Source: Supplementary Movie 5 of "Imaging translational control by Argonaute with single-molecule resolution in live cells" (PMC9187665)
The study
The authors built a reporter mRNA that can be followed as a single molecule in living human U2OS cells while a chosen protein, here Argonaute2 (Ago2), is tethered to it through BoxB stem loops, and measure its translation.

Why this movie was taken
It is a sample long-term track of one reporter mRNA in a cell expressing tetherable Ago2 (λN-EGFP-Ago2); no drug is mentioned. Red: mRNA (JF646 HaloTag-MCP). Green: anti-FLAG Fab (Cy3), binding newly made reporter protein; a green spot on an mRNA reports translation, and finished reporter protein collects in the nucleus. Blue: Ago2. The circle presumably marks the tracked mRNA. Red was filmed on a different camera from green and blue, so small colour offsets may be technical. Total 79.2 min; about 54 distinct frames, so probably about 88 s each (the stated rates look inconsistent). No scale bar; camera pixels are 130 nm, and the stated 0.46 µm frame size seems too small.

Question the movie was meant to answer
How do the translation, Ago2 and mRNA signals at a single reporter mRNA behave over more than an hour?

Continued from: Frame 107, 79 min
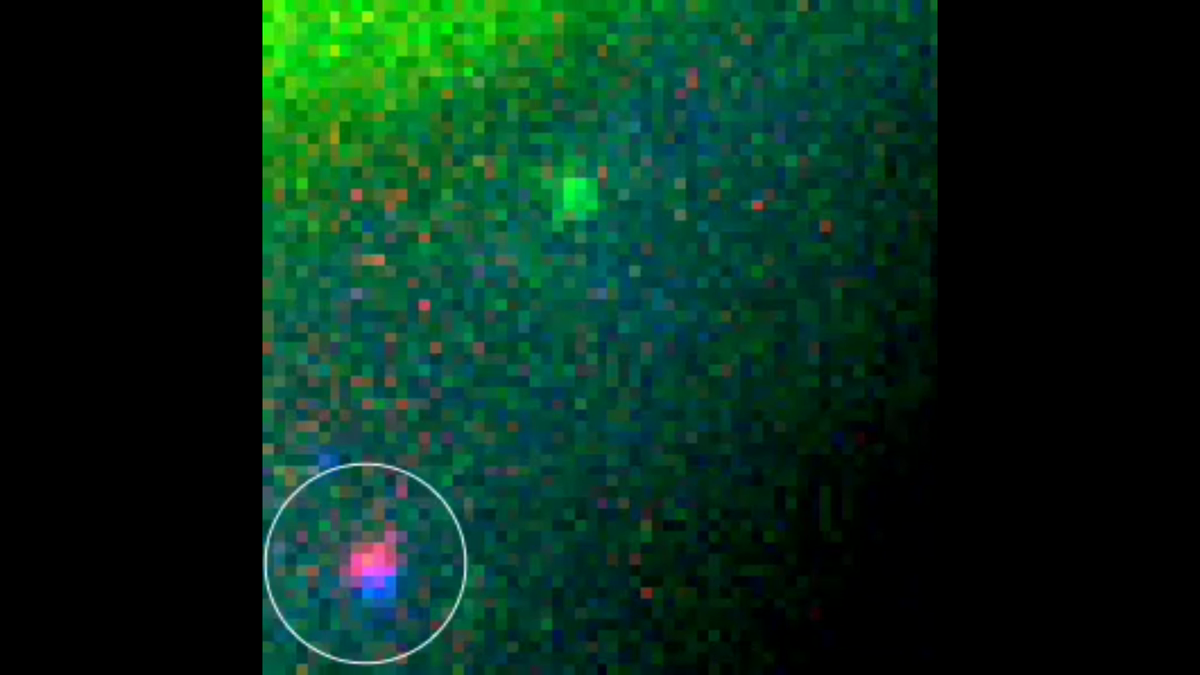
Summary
Each reporter mRNA carries MCP-labelled stem loops and BoxB loops that capture λN-Ago2, and Fab reports nascent protein when ribosomes translate it. In other work, Ago2 recruits GW182 and deadenylases to repress translation and promote decay. At 0 min the circled mRNA had weak MCP and a modest Fab spot, while a brighter neighbour already carried Ago2. They met by 6 min, but the circle had moved to the neighbour by 4.5 min, and a weak MCP patch stayed at the meeting place until about 18 to 20 min. The two probably passed and separated. From 7 to 79 min one MCP–Ago2 particle moved together through the cytoplasm, mostly in steps below 1 µm, with jumps of about 2.2 and 2.5 µm near 22 and 54 min. MCP fell by about a third around 54 min and stayed lower. Ago2 was about 1.5 times stronger from 27 to about 61 min, then returned to its early level. No Fab spot joined the particle, while Fab foci without clear accompanying mRNA appeared elsewhere around 39–40, 60 and 75–79 min.

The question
The movie answers this partly. From about 7 min (13, 40, 51 and 79 min among the frames shown), Ago2 stays with the mRNA and translation is undetectable. Averaged over the track, Fab at the particle is at most a few percent of that in the Fab foci, so weak steady translation is also unlikely. In a companion track of gradual silencing, Fab on the mRNA is plain at the start and then fades, so the method can show translation. Shared movement over many steps supports Ago2 binding better than overlap does, since the nearly constant 0.25 µm offset is largely a camera effect. The mRNA persists for over an hour, but its lower MCP after 54 min means that partial loss cannot be excluded. Ago2 was already on this mRNA at 0 min, and the early Fab belonged to a different, weaker mRNA without visible Ago2. No switch from translation to silence was seen, and with no untethered control the cause of silence is not shown.

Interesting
First, MCP drops by about a third around 54 min, in the same interval as the largest jump, then stays level. A second mRNA may have separated, MCP may have been lost, or the stem-loop end may have been trimmed; bleaching or focus could contribute. I am fairly confident of the drop, not of its cause. Unsaturated, calibrated MCP intensity and two-colour smFISH of the two mRNA ends would test this.

Second, Ago2 swells from about 27 to 61 min without matching MCP. More λN-Ago2 may join the loops or a P-body-like assembly. Confidence is moderate, because focus also varies. FRAP of the focus and a DDX6 or DCP1A marker would help. The slow motion, roughly 0.002 µm²/s, also suggests a large or tethered particle: the two jumps are longer than simple diffusion at that rate would usually give, while the pauses could be chance. Subsecond imaging with nocodazole would separate tethering from motor runs.

Third, the Fab focus at 75–79 min has no clear MCP or Ago2. It could be clustered reporter protein, or a polysome whose mRNA is poorly labelled or degraded at the MCP-binding end. I am confident it is a real object. A companion track described as a rare splitting event also shows Fab foci without MCP or Ago2. Puromycin should release a polysome's nascent chains, and smFISH against the coding region would reveal hidden RNA.

